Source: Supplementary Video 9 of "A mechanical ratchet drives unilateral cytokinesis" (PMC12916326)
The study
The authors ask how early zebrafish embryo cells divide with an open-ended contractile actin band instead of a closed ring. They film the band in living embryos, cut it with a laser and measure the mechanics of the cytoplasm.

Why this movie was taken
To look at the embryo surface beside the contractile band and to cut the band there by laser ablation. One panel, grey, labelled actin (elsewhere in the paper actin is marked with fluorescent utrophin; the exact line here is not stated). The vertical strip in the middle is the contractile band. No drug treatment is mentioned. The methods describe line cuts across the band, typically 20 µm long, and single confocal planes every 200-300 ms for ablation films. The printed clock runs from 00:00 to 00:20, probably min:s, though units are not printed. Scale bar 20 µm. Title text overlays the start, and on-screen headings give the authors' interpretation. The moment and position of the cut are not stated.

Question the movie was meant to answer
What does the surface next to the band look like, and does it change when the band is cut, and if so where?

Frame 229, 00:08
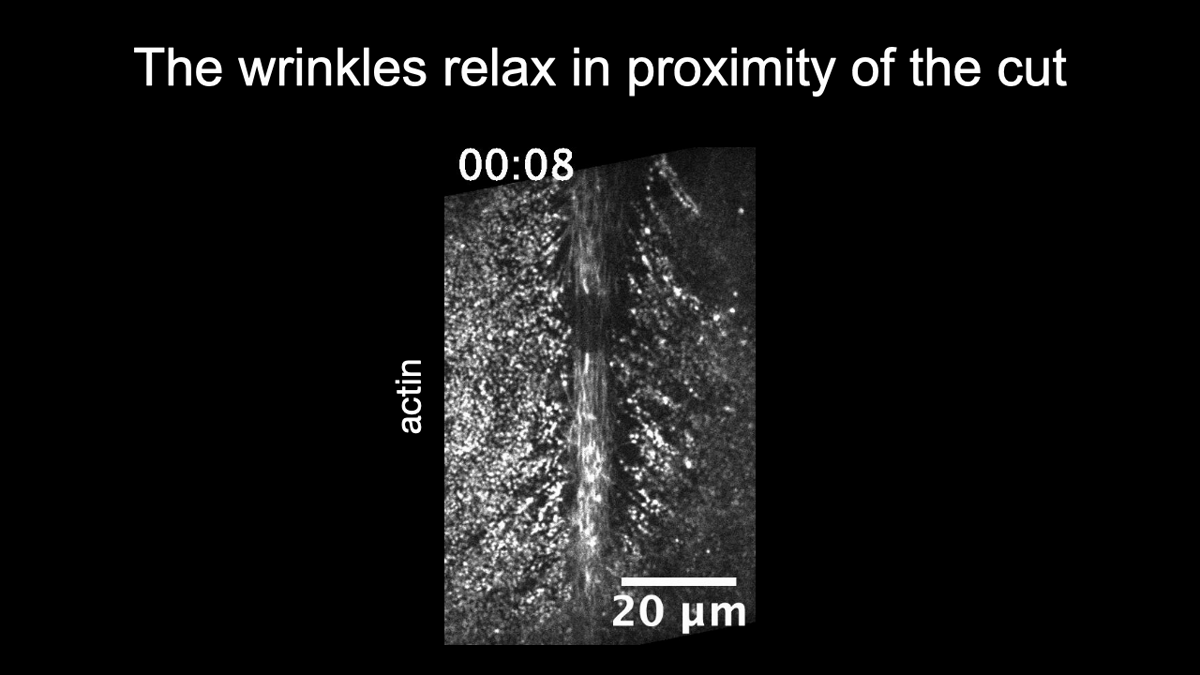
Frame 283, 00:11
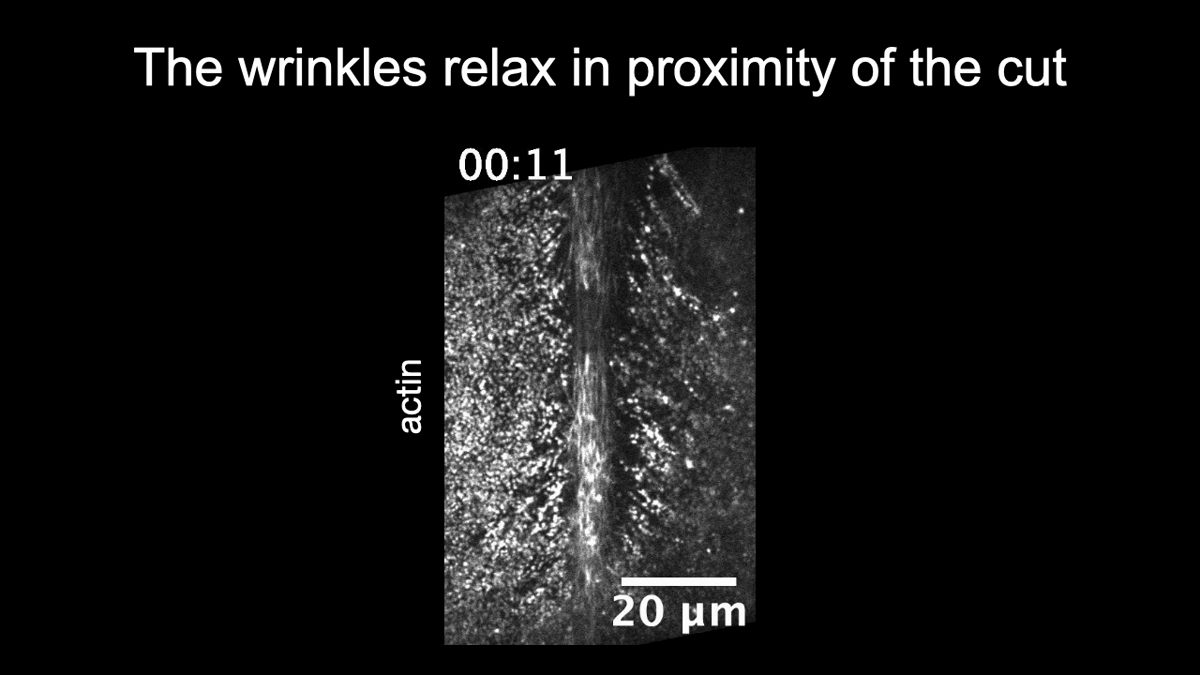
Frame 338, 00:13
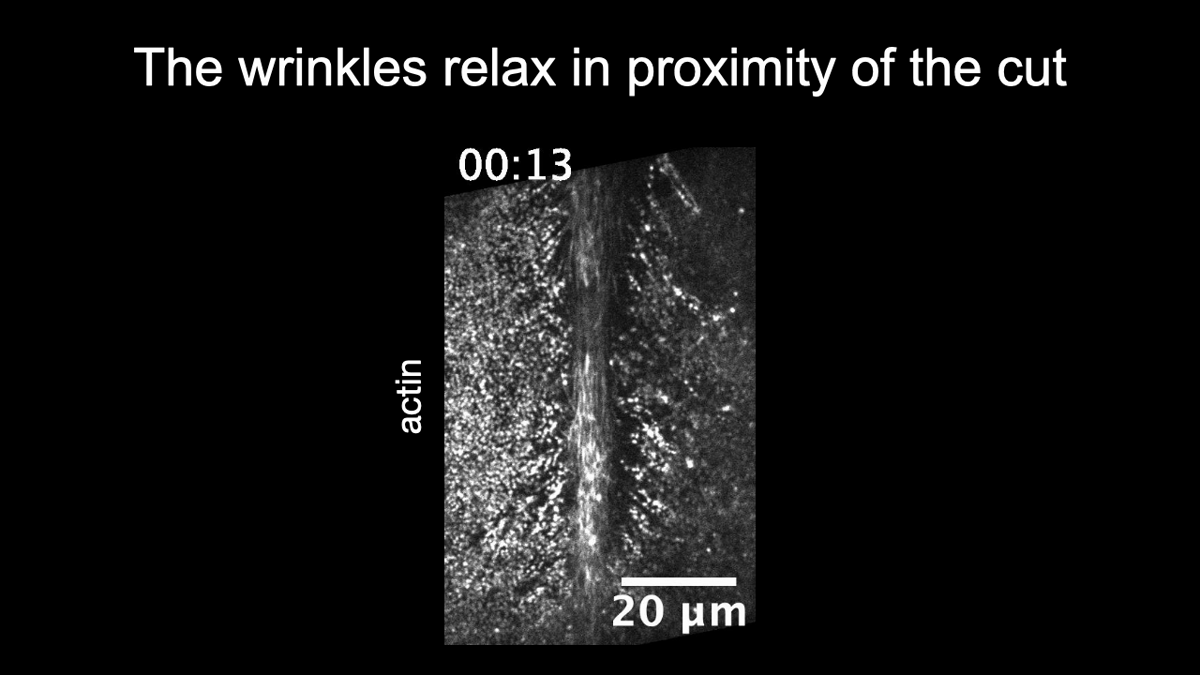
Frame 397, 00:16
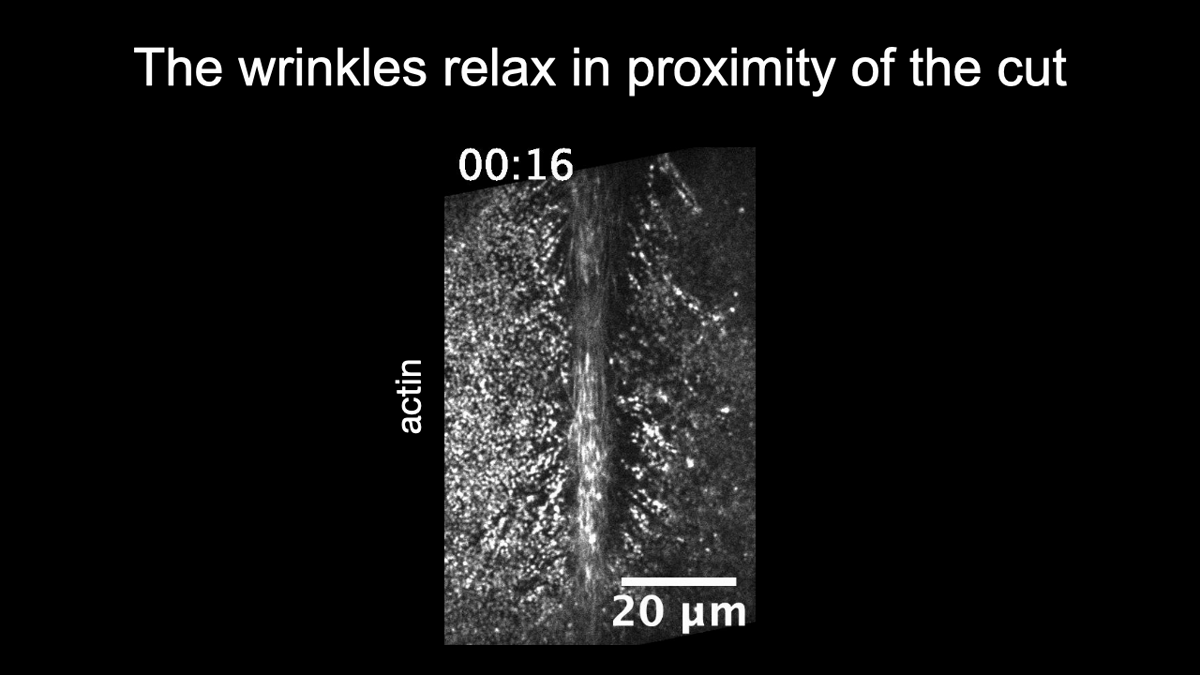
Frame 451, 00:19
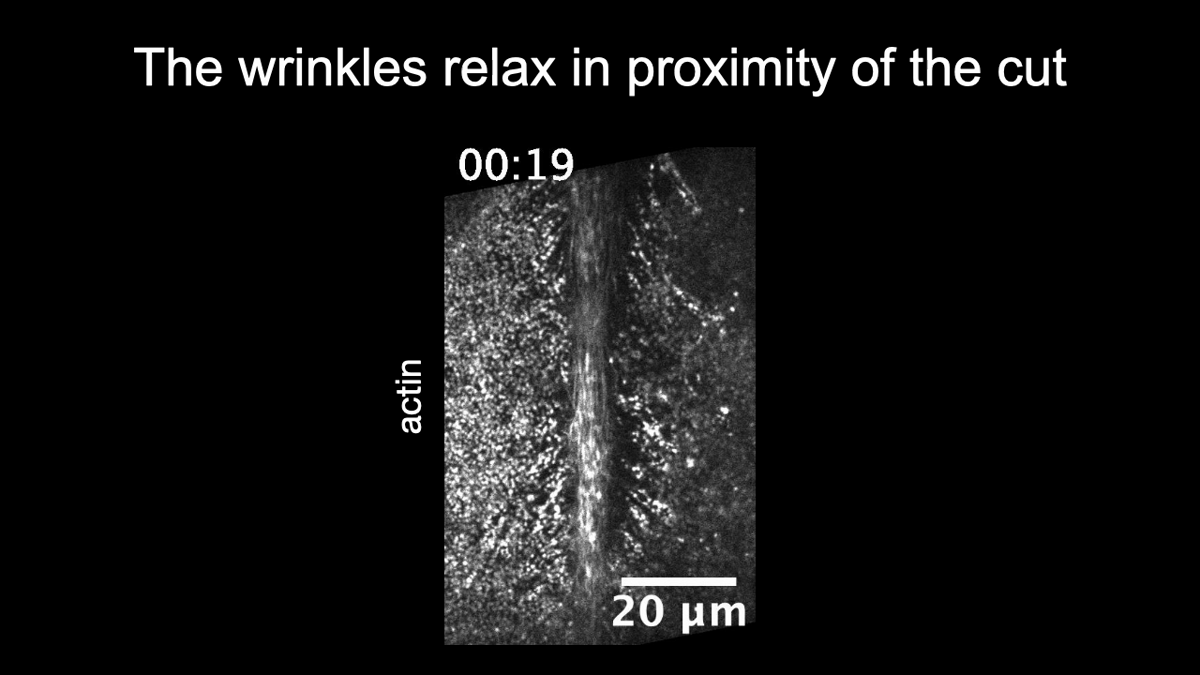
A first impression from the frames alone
The band's gap refills with actin in place while its ends stay about 12 µm apart. Frames: the gap is nearly empty at 00:03–00:05. Faint strands appear from about 00:06–00:08, and by 00:19–00:20 the gap is at least as bright as the far stump. The stumps never approach each other. Mid-gap, the part exposed longest, is brightest, so the fill does not look like growth or sliding inward from the stumps. Inference: the cell may rebuild the band locally within seconds, which would let an open-ended band survive damage without closing mechanically. Utrophin rebinding after bleaching, or deeper actin entering focus, could look similar.

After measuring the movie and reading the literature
Cut actin band refills while ends stay apart
After a laser cuts the actin band that divides a zebrafish egg cell, the gap fills with actin signal again within about 17 seconds while the cut ends stay apart, which the source paper already reports and plots as fast healing of the band.

The early zebrafish embryo divides with an open-ended actin band. Here a laser severs the band and the two ends spring apart. The first reader noticed that the gap then fills with actin signal although the ends never meet. That is correct for this one cut. The gap opens from about 3 to 12 µm in some 8 s and does not close. Signal between the ends is lowest 2-3 s after the cut, then climbs to about 0.95 of the earlier band level. It reaches the level of the upper stump but not the lower one, so the brightness claim is half right.

The fill lies mainly on the track of the band. The right flank and background hardly change and the picture stays equally sharp, which speaks against a change of focus; a strip just left of the band does brighten too. Streaks in the gap are nearly stationary and the middle rises fastest, so in this embryo the fill is not simply carried in from the ends.

Other cuts are mixed. Of four further full-width cuts, one refills clearly, one refills while its stump also brightens and so may be partly focus, one shows a trace and one stays empty. None repeats the middle-first pattern. Small cuts inside the band refill partly in two of two interphase examples and hardly in two of two M-phase examples within 7-12 s; the samples are too few and the films too uneven to claim a phase effect.

The likeliest reading is local healing by actin assembly (about 0.7). The decisive tests, a bleach-only control on the band, a z-stack, myosin label and a recut, cannot be run on these films. A cut in resting cortex that did not open recovered half its loss in about 3 s, so rapid exchange of label or actin exists in this egg. The mechanism is therefore untested, and so is whether the new material carries load.

Healing itself is already the authors' result. Their text gives about 15 s, the Methods about 10 s, and Fig. 1e with Supplementary Fig. 1h plots actin grey value between the severed ends against recoil in four embryos. Referees discussed it. The authors kept cutting to suppress healing, and the band still stopped recoiling, so they argue for anchoring. Repair of a cut division cortex is also known in human cells. Only the spatial pattern of the fill is left, and it differs between embryos.

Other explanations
1. Label returning to bleached but uncut filaments (about 0.15 as main cause). For: in Video 2 (1 cut) the resting cortex, which did not open, recovers from 0.38 to 0.85 of its surroundings, half in about 3 s, so exchange of label or actin can be fast. Against: the stumps recoil to about 12 µm, and the area exposed by recoil, wider than the laser line, starts dark too; the band gap has a lag and is slower (half in about 10 s). The cortex line is itself a laser cut, so this does not settle it.

2. Deeper actin or change of focus (about 0.1). For: single plane; in Video 3 panel 3 the upper stump brightens with the gap (48 to 104); in Video 2 both flanks at the gap also rise (41 to 49 and 38 to 53) while stumps dim, so its fill is not strictly confined to the band. Against, in the main film: sharpness and lower stump brightness level, right flank nearly flat.

3. Growth or sliding from the stumps (below 0.1 as sole cause here): streaks stationary and middle brightest. It remains possible in Video 3 panels 1 and 3, which are dimmest in the middle while filling.

4. Display rescaling: rejected, background 35-36 throughout after the cut.

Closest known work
PMC12916326 (source, opened): same system and same measurement, actin grey value in the gap against recoil length. Left over: only the spatial pattern of the fill.

PMC5673306 (opened): human RPE1 cells cut at the cytokinetic equator recoil, and most repair the cortex and resume furrowing (8 of 12 within 10 min). It has an actin-EGFP bleach control, which recovered without outward movement; the zebrafish films lack one. Differs in cell type, closed ring and time scale.

A C. elegans contractile-ring gap-repair paper (Silva et al., J Cell Biol 2016) is recalled from memory only; not found by search and the id tried was not available. Untested lead.

PMC6636100 (opening only): actin polymerisation at laser wounds in HeLa cells; a general relative.

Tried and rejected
Whole-field brightness change: background flat. Focus drift in the main film: sharpness level. Stumps growing or sliding in: no inward movement, gap never narrows. Exposure age alone giving the middle peak: 6 s slopes after local exposure are 3.1-3.9 grey/s at y 310-340 but 1.0-1.5 at y 290-305; weak, because moving stump edges blur the start times near the ends. Middle-first as a rule: 0 of 4 other full cuts. Video 2 cortex cut as bleach control: faster, but not a pure bleach. Video 3 panel 3 as a clean repeat: dropped, stump brightens too.

